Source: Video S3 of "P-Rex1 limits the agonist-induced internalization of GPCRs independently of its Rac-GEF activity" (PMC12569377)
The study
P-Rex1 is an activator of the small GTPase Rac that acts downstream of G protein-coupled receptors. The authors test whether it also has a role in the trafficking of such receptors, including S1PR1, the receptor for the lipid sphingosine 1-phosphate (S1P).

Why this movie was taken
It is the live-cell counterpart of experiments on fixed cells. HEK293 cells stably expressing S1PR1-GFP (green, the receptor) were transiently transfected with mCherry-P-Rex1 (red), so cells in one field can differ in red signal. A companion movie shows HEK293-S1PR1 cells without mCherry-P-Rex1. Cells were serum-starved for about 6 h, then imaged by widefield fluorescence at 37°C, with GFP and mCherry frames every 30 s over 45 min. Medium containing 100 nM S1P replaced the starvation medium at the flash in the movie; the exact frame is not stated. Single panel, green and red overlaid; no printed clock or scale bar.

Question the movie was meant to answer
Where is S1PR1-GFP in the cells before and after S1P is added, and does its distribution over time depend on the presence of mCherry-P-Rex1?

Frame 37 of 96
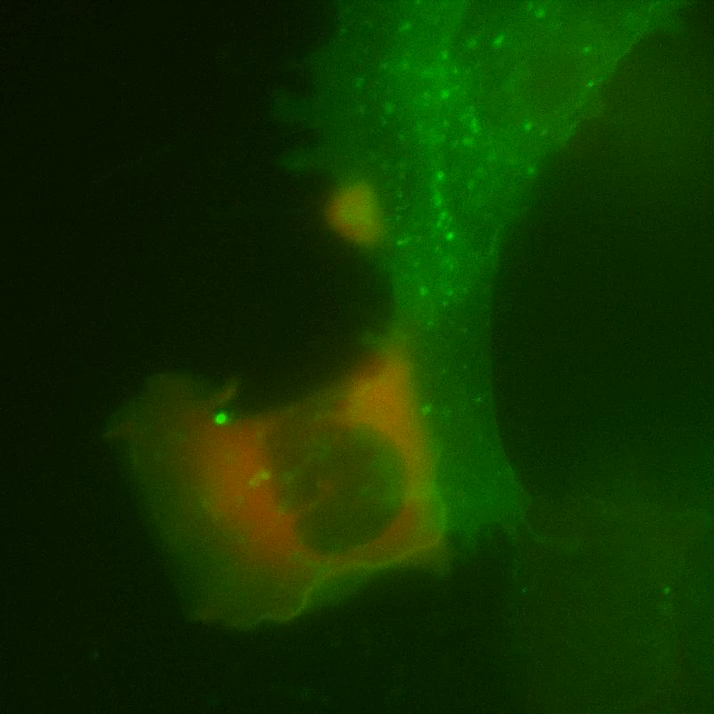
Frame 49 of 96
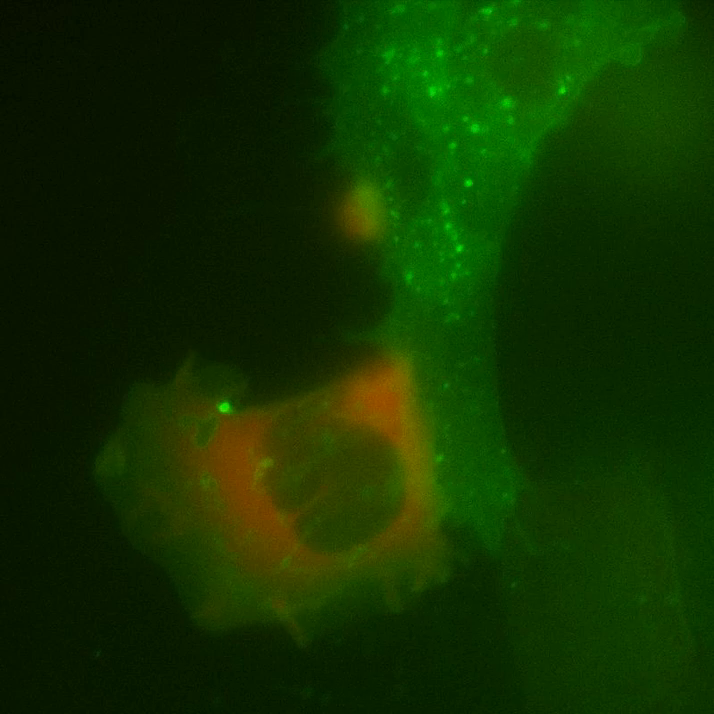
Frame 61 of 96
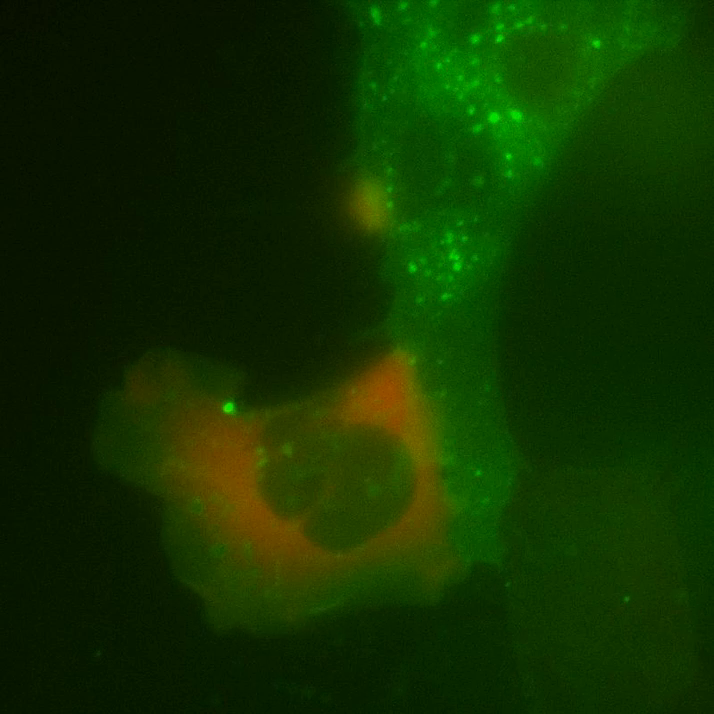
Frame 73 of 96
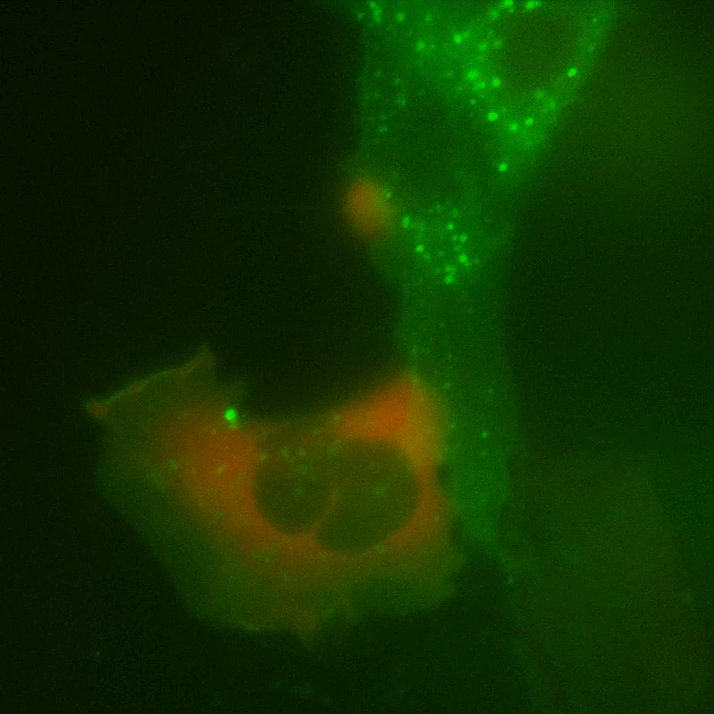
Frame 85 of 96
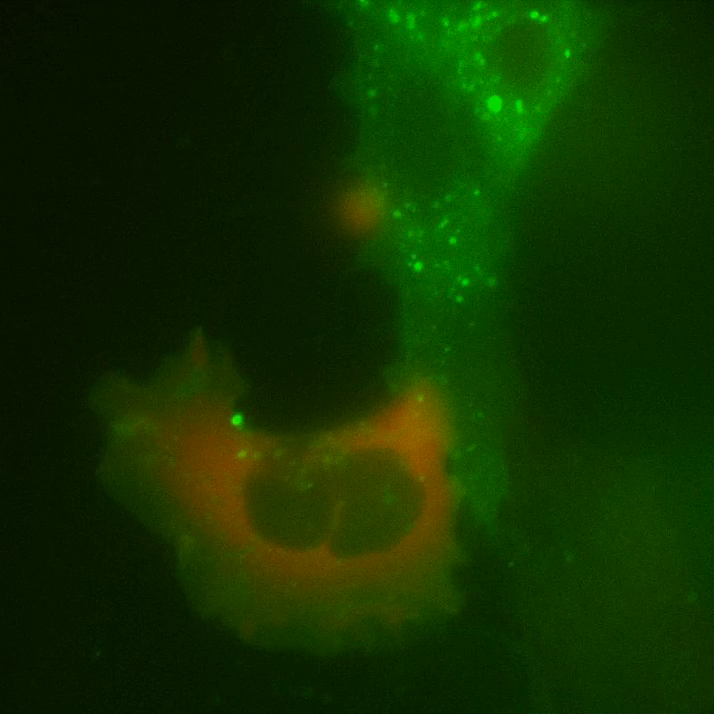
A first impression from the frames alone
Nuclear shadows appear in the P-Rex1-negative cells only after S1P, an independent sign that receptor leaves the surface. Before S1P, S1PR1-GFP covers the P-Rex1-negative region almost evenly and neither nucleus is obvious. From about frames 37-47 the upper nucleus becomes an oval clearing, and the lower one follows by about frames 47-68. In widefield, surface receptor above and below a nucleus fills it with signal, whereas receptor in cytoplasmic endosomes cannot. A deepening nuclear shadow would therefore report membrane clearance without counting puncta. The notes use the clearing only to infer a second cell. Focus change, nuclear movement or cell thickening could produce the same shadow.

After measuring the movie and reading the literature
Nuclear shadows are not a clean internalization readout
Dark nuclear outlines do sharpen in two P-Rex1-negative cells about 15-20 minutes after S1P, but nuclei are already visible before S1P in three control cells and in the P-Rex1 cell, and cell movement and vesicle glow contribute to the effect, so the shadow does not measure receptor loss on its own.

No vehicle swap, nuclear dye or cell-height measure exists for this movie, so the cause of the shadows cannot be proved; the ratio test that could be run went mostly against the claim.

After S1P (black frame 5) the two P-Rex1-negative cells contract and brighten, then retract while vesicles gather. Oval clearings then appear in 2 of 2 cells, the upper from frames 32-33, the lower from about 42 and full by about 66. The event is real. A speck on the glass stays equally sharp throughout, so the focal plane did not shift.

That nuclei emerge only after S1P does not hold. In the companion movie without mCherry-P-Rex1 nuclei are visible before S1P in 3 of 3 cells measured, at 0.79-0.85 of puncta-free cytoplasm. The P-Rex1 cell has a shadow before S1P too (0.86-0.88). A shadow is therefore compatible with receptor still on the surface.

The proposed ratio is also a weak readout. In the same three control cells, all visibly internalising, nucleus over puncta-free cytoplasm stays flat in one, rises in one, and deepens in one (0.85 to 0.71) before recovering. The membrane sheet covers both places, so its loss dims both. When vesicles are left in the ring, contrast deepens in 3 of 3, and a spot-removed oval score also deepens in 3 of 3, but both keep vesicle haze and so are not independent of puncta.

In the main movie the upper-cell ratio falls from 0.90 to 0.68, two thirds of it from a brighter rim; the nucleus only goes from 66 to 60 and stays above the 45-49 of that region before S1P. The lower nucleus loses 17%, where a bright contracted body had moved away.

One part survives, narrowly. In 3 of 3 control cells absolute GFP over the nucleus falls 25-27% by frames 58-62, against about 9% for the field. Some surface loss over the nucleus is likely, though it partly reverses by frame 92. It does not separate P-Rex1 from control here: the one P-Rex1 cell shows no net fall from frame 4, yet drops 18% from its post-S1P peak.

The paper already reports sheet-to-vesicle movement and its reduction by P-Rex1, by edge measurement and standard images with nuclei visible at 0 min. The shadow is an unmeasured by-product of that result, mixed with shape change, and adds no independent evidence in these few cells.

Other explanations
1. SURFACE CLEARANCE ALONE, as proposed (about 12%). For: over-nucleus GFP falls in 3 of 3 control cells and 17% in the lower cell; one control cell deepens on the puncta-free ratio. Against: puncta-free ratio flat or rising in 2 of 3 control cells that plainly internalise; nuclei visible before S1P; upper-cell effect mostly in the ring; the P-Rex1 cell also falls 18% from its post-S1P peak.

2. SHAPE CHANGE AND OVERLAP ALONE (about 12%). For: strong contraction and brightening at frames 7-20, retraction and clearing of overlap. Against: fairly stationary control cells also lose GFP over the nucleus.

3. FOCUS OR DISPLAY CHANGE (about 1%). Against: constant speck size and height, no saturation. Cell height can still change relative to a fixed focal plane.

4. BLEACHING. Cannot by itself make a spatial shadow. Field decline is about 8% (main, after frame 11) and about 9% (control), too small for a 25% nuclear fall, but it takes part of it.

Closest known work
PMC12569377 (source; opened) is the nearest: same cells, same movie, loss of the receptor sheet and gain of vesicles, fixed images that show nuclei before and after S1P. Left over: only that GFP over the nucleus was measured, and that it does not give a clean readout.
PMC6294635 (opened, passages): S1P1-mCherry; S1P lowers plasma-membrane and raises intracellular fluorescence within 5 min, confocal with a delineated membrane region. Same biology; edge rather than nuclear area.
PMC10600135 (opened, passages): same group, S1PR1-GFP internalisation in PC12 by fixed confocal; no nuclear-shadow measure in the passages read.
PMC10300261 and PMC3865155 (abstracts only): S1PR1 surface retention or internalisation by other means.
Seven searches found no paper using a nuclear shadow as a widefield clearance readout; they match titles and abstracts only, so this is weak evidence of absence.

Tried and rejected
A fixed-path ROI for the P-Rex1 nucleus crossed membrane folds and missed the nucleus later, giving ratios above 1; replaced by red-channel segmentation. Minimum-seeking points wandered in mmc3; replaced by fixed centres and rings in three cells, which changed the verdict from 'ratio never deepens' to 'deepens in 1 of 3'. The oval detector was ambiguous before S1P in the main movie, with minima on box edges. A first speck search missed frames 1-4 because of drift; a wider window recovered it. Upper-nucleus tracking failed at frame 87. The lamella patch that fell 61 to 27-22 lies near a moving edge and is not used. One plotting call failed and was rerun.

